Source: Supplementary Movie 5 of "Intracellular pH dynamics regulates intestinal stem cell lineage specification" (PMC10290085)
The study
The authors grow 3D organoids from mouse small intestine (duodenum), measure intracellular pH along the crypts, block the H+ extruder NHE1 with the drug EIPA or by inducible CRISPR, and examine crypt growth and cell fate.

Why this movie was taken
It is the drug-treated half of a lineage-tracing pair; Movie 4 is the untreated control. One Atoh1CreERT2;Rosa26tdTomato organoid in EIPA (5 µM in the paper) is filmed live from day 2 to day 3 of growth. Tamoxifen was added on day 1 for 24 h, so cells expressing ATOH1, the master regulator of the secretory lineage, and their descendants carry tdTomato. Single panel: bright field in grey, with tdTomato apparently in magenta (no colour key). The printed clock runs from 00:00 to 16:00 hr over about 49 frames, about 20 min apart; the methods state 30-min intervals over 48 h, so the interval is uncertain. Scale bar 20 µm. Treatment is not labelled in the frames.

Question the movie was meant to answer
With NHE1 inhibited, does the number of tdTomato-labelled secretory cells in the crypt region change over time, and how does the crypt region's shape behave?

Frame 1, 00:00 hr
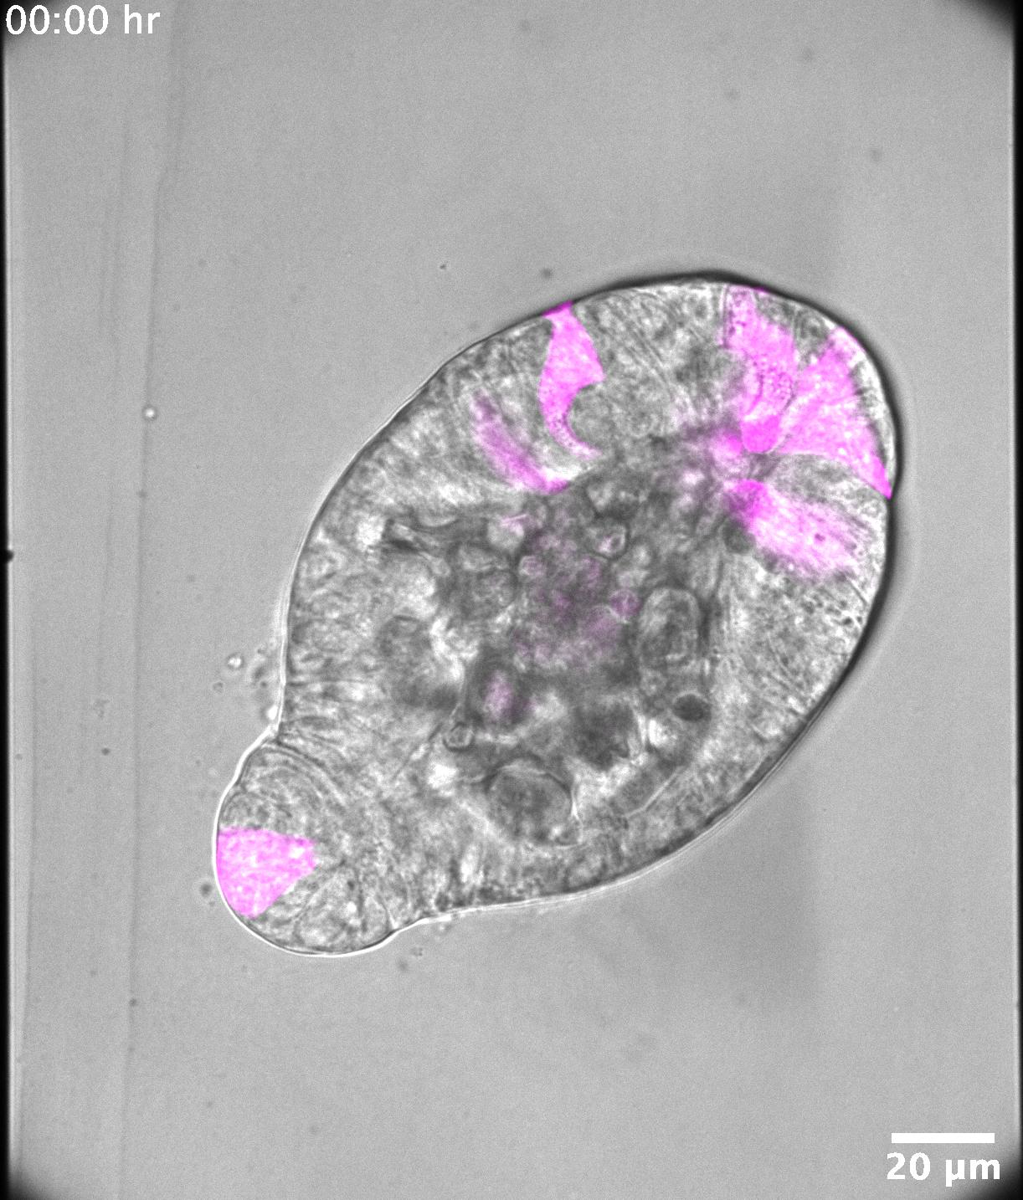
A mouse duodenal organoid is a closed, single-layered epithelium, with basal surfaces facing the gel and apical surfaces facing a lumen that collects shed cells. Crypts bud from its wall. In them, stem cells sit between Paneth cells and divide, and daughters with low Notch signalling switch on ATOH1 and become secretory, while their high-Notch neighbours become absorptive. NHE1 normally exports H+ in exchange for Na+, so EIPA should make the cells more acidic, although pH is not measured here. The experiment asks whether secretory cells still accumulate and the crypt still grows under the drug. Since the tamoxifen pulse is ending, new tdTomato cells would come mainly from division of labelled cells or from late reporter build-up.

At the start, the organoid has one short bud set off by a shallow neck, so crypt formation has begun. The bud holds one clear tdTomato cell, a wedge with a broad base that narrows toward the lumen. At the opposite end, several labelled cells converge on a narrow apical point, possibly a second crypt-like region that has not budded; one contains granules, suggesting secretory maturation. Two more labelled cells lie along the flank. Faint signal among the luminal debris probably marks shed labelled cells, or autofluorescence.

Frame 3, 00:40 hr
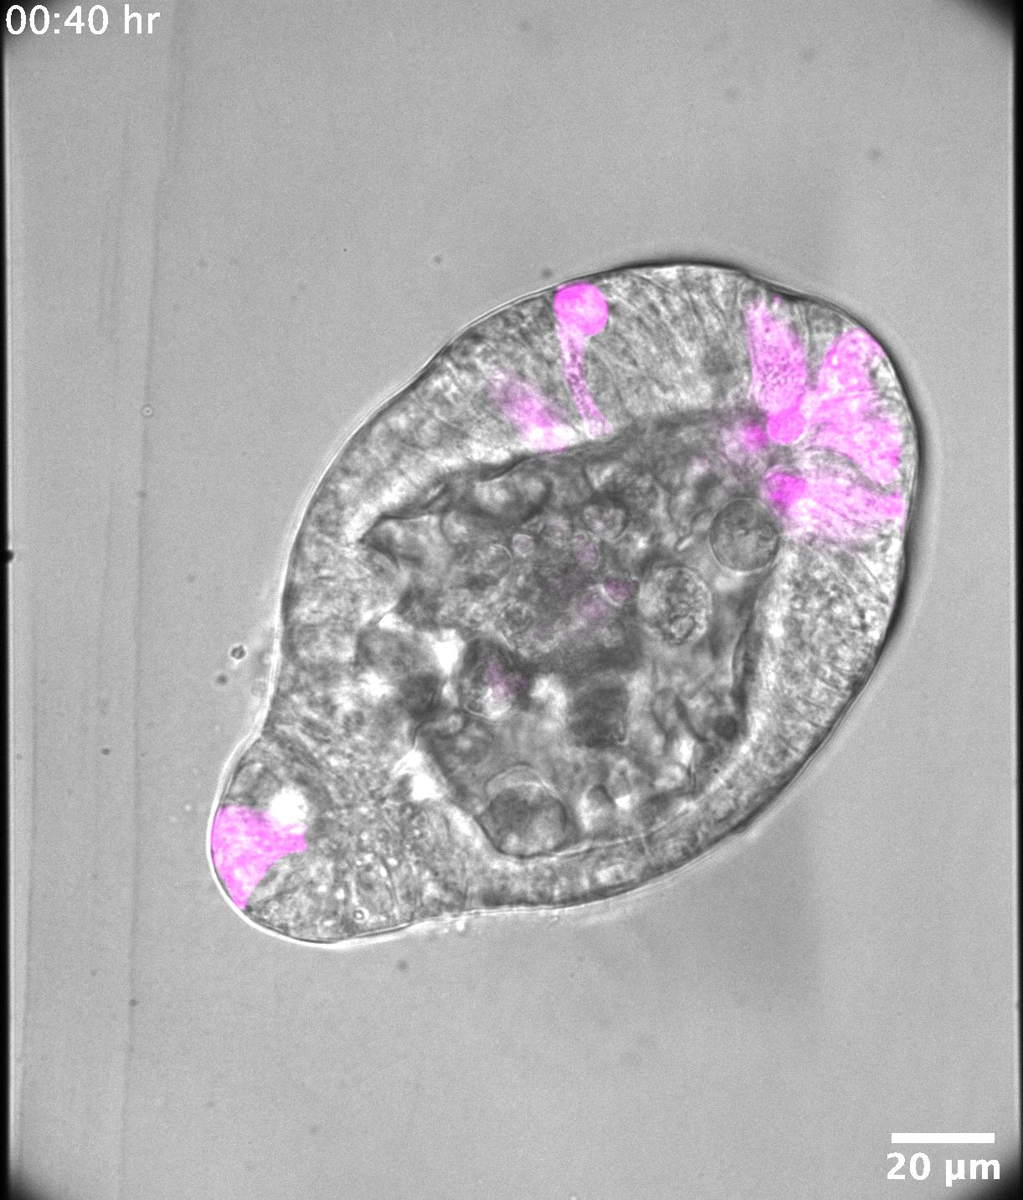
The secretory cells are being remodelled within the wall, but this interval shows no clear gain in their number. The nearer labelled flank cell changes most: its broad wedge straightens, then draws into a smooth, round body about 10 µm across at the basal surface, joined to the lumen by a thin stalk containing granules. Dividing gut cells usually round up apically, so this basal rounding is not a typical mitosis. Probably the cell body with its nucleus is being squeezed basally by crowded neighbours, although early basal extrusion is possible. The granules support secretory maturation.

The bud keeps its single labelled cell, and a refractile, rounded space appears beside that cell's apical end; it may be crypt lumen or a vacuole. One side of the neck flattens, while the main lumen looks wider and clearer. Fluid entering the lumen could stretch the wall and open the neck, but a focal shift could contribute. The opposite labelled cluster still converges apically, without budding.

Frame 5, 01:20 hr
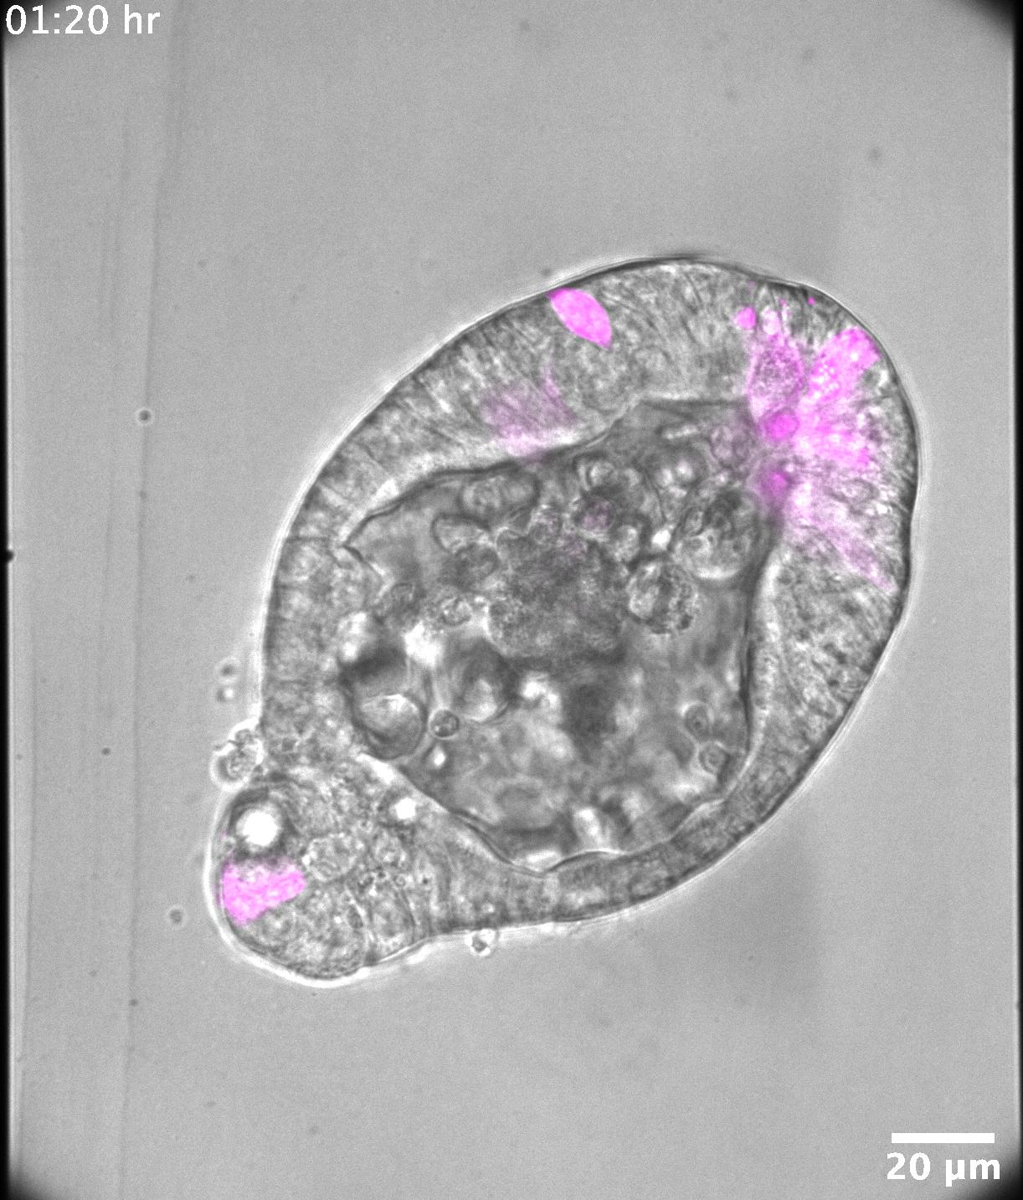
The organoid is stretching along its long axis while its secretory cells are reshaped, and the bud still gains no labelled cell. The bud tip has moved outward by several micrometres as the lumen widens toward the neck, which suggests that rising luminal pressure contributes. Bud growth or a focal shift could add to this.

In the bud, the refractile space has become a rounded, dark-rimmed body of about 10 µm, and the tdTomato cell lies compressed against it on the tip side. It now sits close to the basal surface, so a vacuole or dying neighbour is more likely than the crypt lumen suggested earlier. A grainy body also appears outside the neck, perhaps a basally extruded cell or gel debris.

The flank cell's round basal body flattens into a spindle that stays within the wall, which weakens the extrusion idea; its stalk has fainted from view, either out of focus or retracted. At the opposite cluster, small labelled globules appear basally, possibly cell fragments or tips of out-of-plane cells, so they cannot be counted as new secretory cells.

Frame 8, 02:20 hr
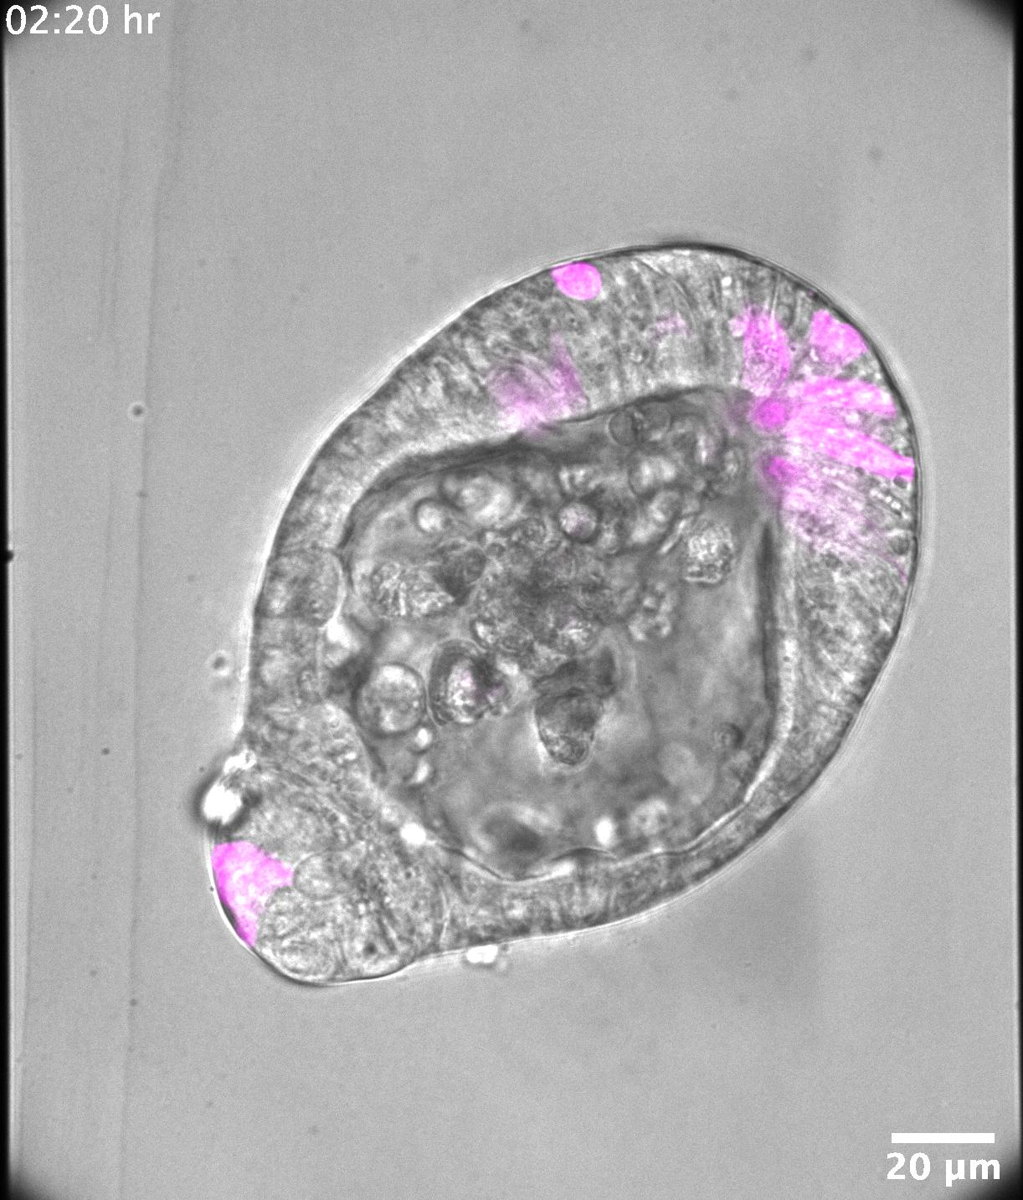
The bud appears to expel the refractile body basally, while its lone tdTomato cell stays in the wall. The body is gone from inside the bud within about 20 minutes, as a bright globe appears outside the neck at the site of the earlier grainy debris. The labelled cell then spreads its base along the basal surface, as if filling freed space. Basal loss of a dying neighbour or its fragment would explain this; old debris coming into focus could mimic it. The bud tip has not advanced further while the main body widens slightly, so the earlier outward movement is not sustained bud growth.

The flank cell shortens and becomes compact and round again at the basal surface without splitting, so its shape changes are reversible. The opposite cluster resolves into separate wedges reaching basally, probably a focal change rather than new secretory cells, and it still does not bud. Near the neck, an unlabelled cell rounds up to about 15 µm, possibly preparing to divide or swelling; no chromosomes are visible to decide.

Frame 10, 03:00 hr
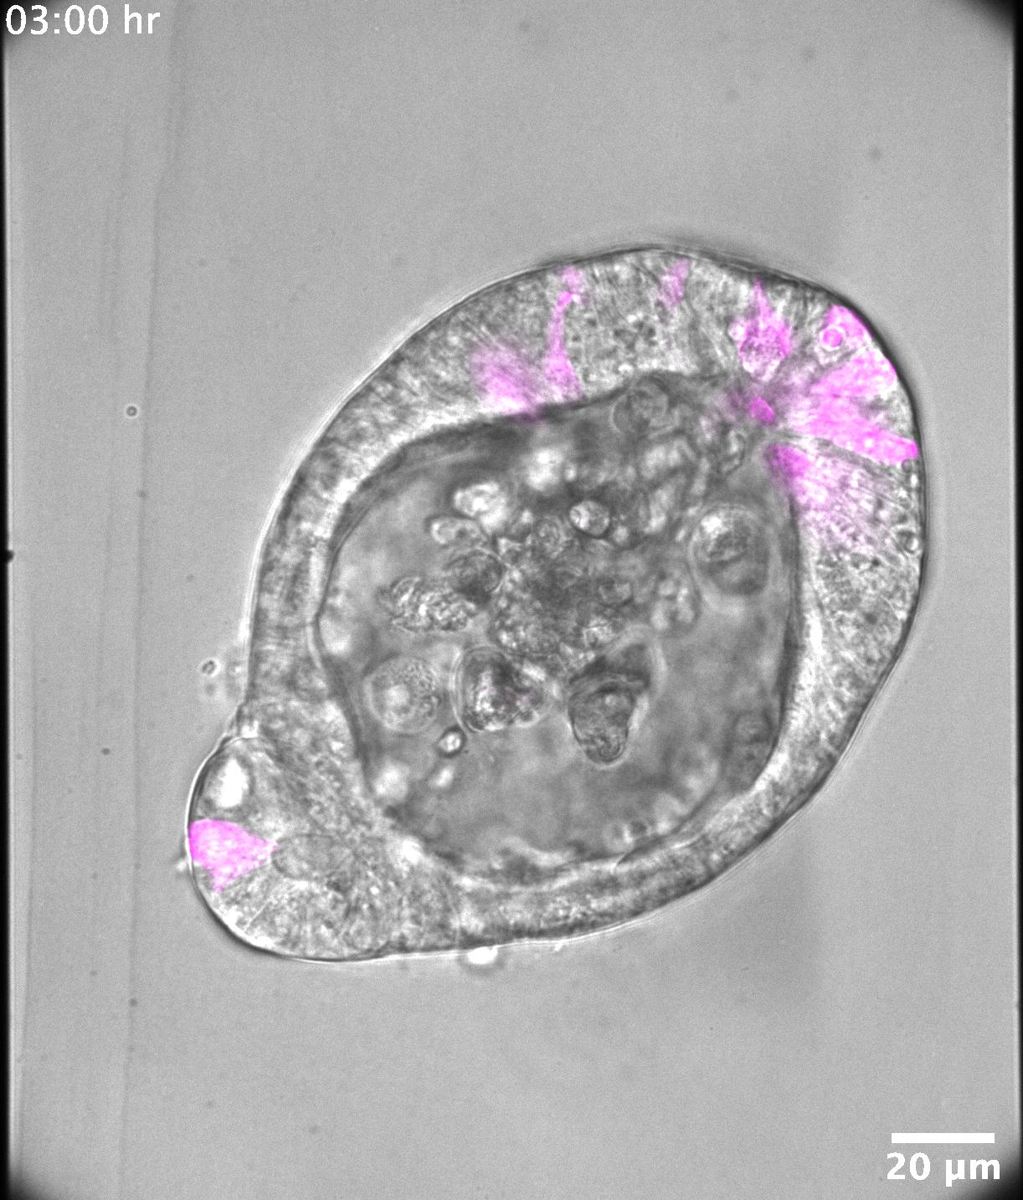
The bud rounds outward on its neck side without gaining a secretory cell, and the refractile body now lies beneath its basal outline. This undermines the earlier expulsion reading: the body was probably retained, taken back in, or only appeared outside in a different plane. The lone tdTomato cell beside it gathers from a broad basal spread into a compact wedge.

The main lumen widens by several micrometres while the outer contour barely changes, so the facing walls thin. Fluid pressure would flatten cells this way, but a focal shift could contribute. Near the neck, the rounded unlabelled cell is gone, with no daughters visible to prove division.

The flank cell's round basal body thins to a beaded process that spans the wall to a thicker apical part, making extrusion still less likely. Its bulk may be moving apically, perhaps with the nucleus. In the opposite cluster, one labelled cell shows a ring-like inclusion, possibly a vacuole, but there is still no bud.

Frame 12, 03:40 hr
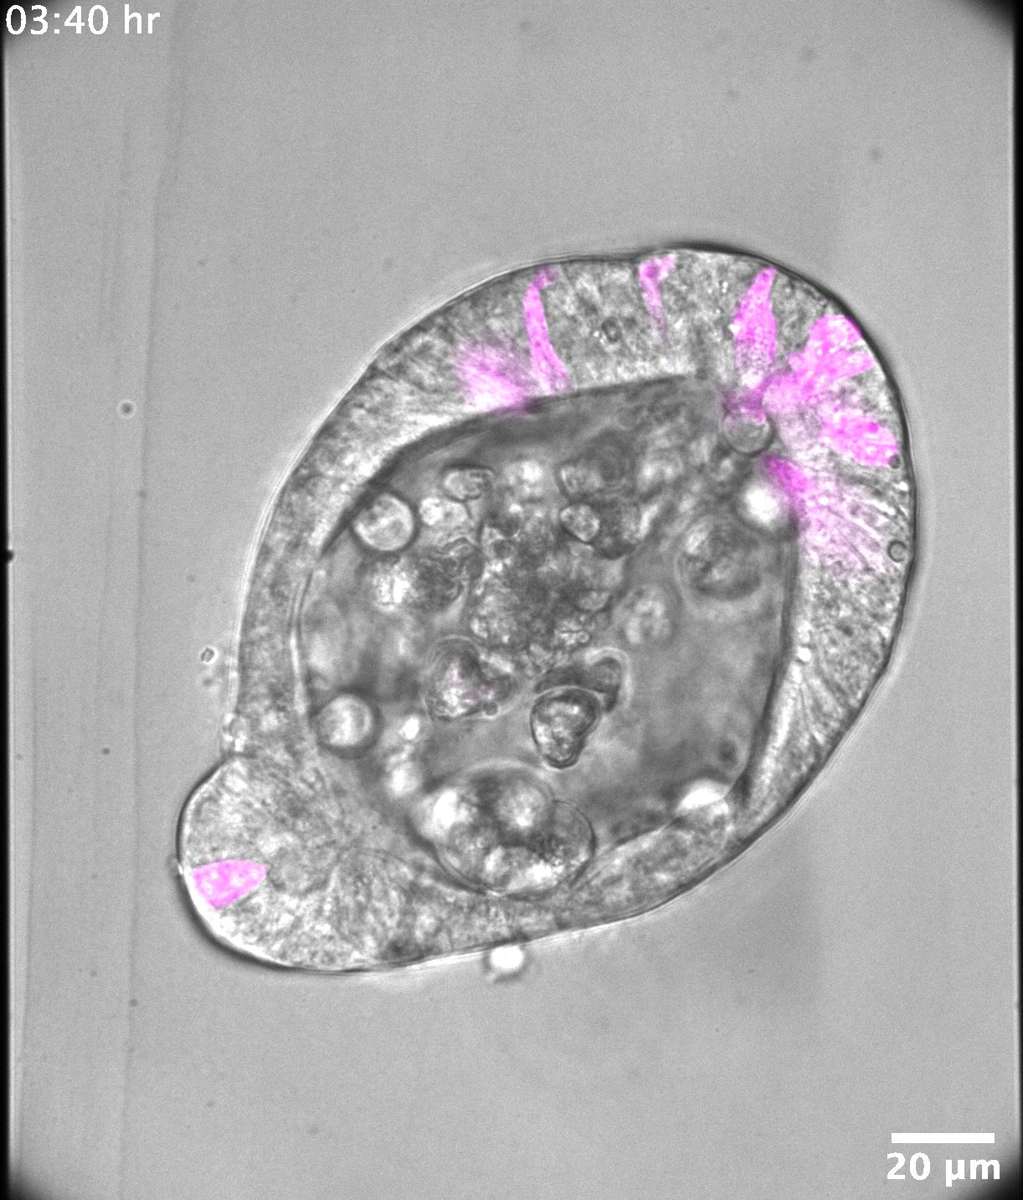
The epithelium is probably shedding or swelling cells into the lumen, while one more secretory cell comes into view in its wall. On the luminal side of the wall beside the bud, a globe about 20 µm across with a smaller partner appears within 20 minutes, then becomes a lobed, grainy mass about 30 µm wide. Dying cells extruded apically and taking up water would look like this, but debris drifting into focus could too. It carries no evident tdTomato, so it gives no sign of secretory-cell loss. Another globe, about 10 µm wide, appears at the apical point of the opposite cluster.

The bud loses its refractile body from view and becomes rounder at a sharper neck, with its lone labelled cell now a narrower wedge. Its small outward shift matches drift of the whole organoid, so it is not growth.

The flank cell's beaded process fills out into a continuous spindle spanning the wall, which confirms it remains integrated. Between it and the cluster, a third labelled flank cell, only a faint basal trace at 03:00, sharpens into a small basal wedge and then a slender tapering process. It probably enters the section rather than arising anew. The opposite cluster resolves into separate wedges without budding, and its ring-like inclusion is no longer visible.

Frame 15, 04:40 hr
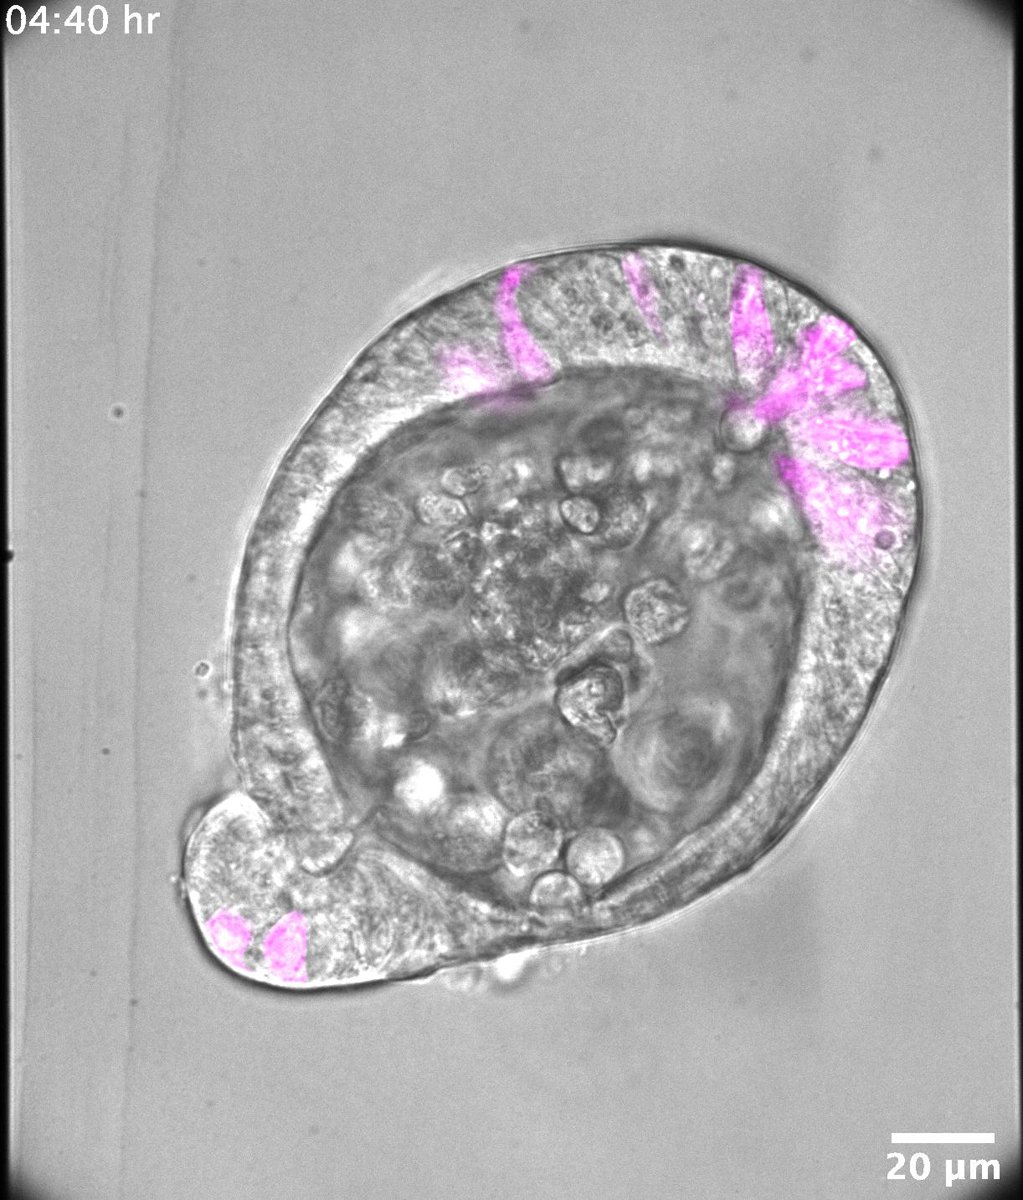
The bud now shows two tdTomato cells where it had one, its first apparent gain of a secretory cell under the drug. The labelled wedge lengthens, pinches into a two-lobed shape, then resolves over about 40 minutes into two similar bodies side by side near the basal surface. Division of a labelled progenitor could do this, since both daughters would inherit the reporter. But no apical rounding or chromosomes are visible, and the pair together looks larger than the original wedge, so a second labelled cell may instead have moved into focus.

The bud also becomes more sharply set off, as a cleft deepens on one side of its neck. Meanwhile, the main lumen widens and the wall beyond the neck's other side thins, consistent with fluid pressure. Part of the new neck shape may therefore come from main-body swelling rather than crypt growth.

The lobed luminal mass gives way to separate globes, suggesting a loose cluster of shed cells. The opposite cluster looks fuller in one wedge, probably through focus, and still does not bud.

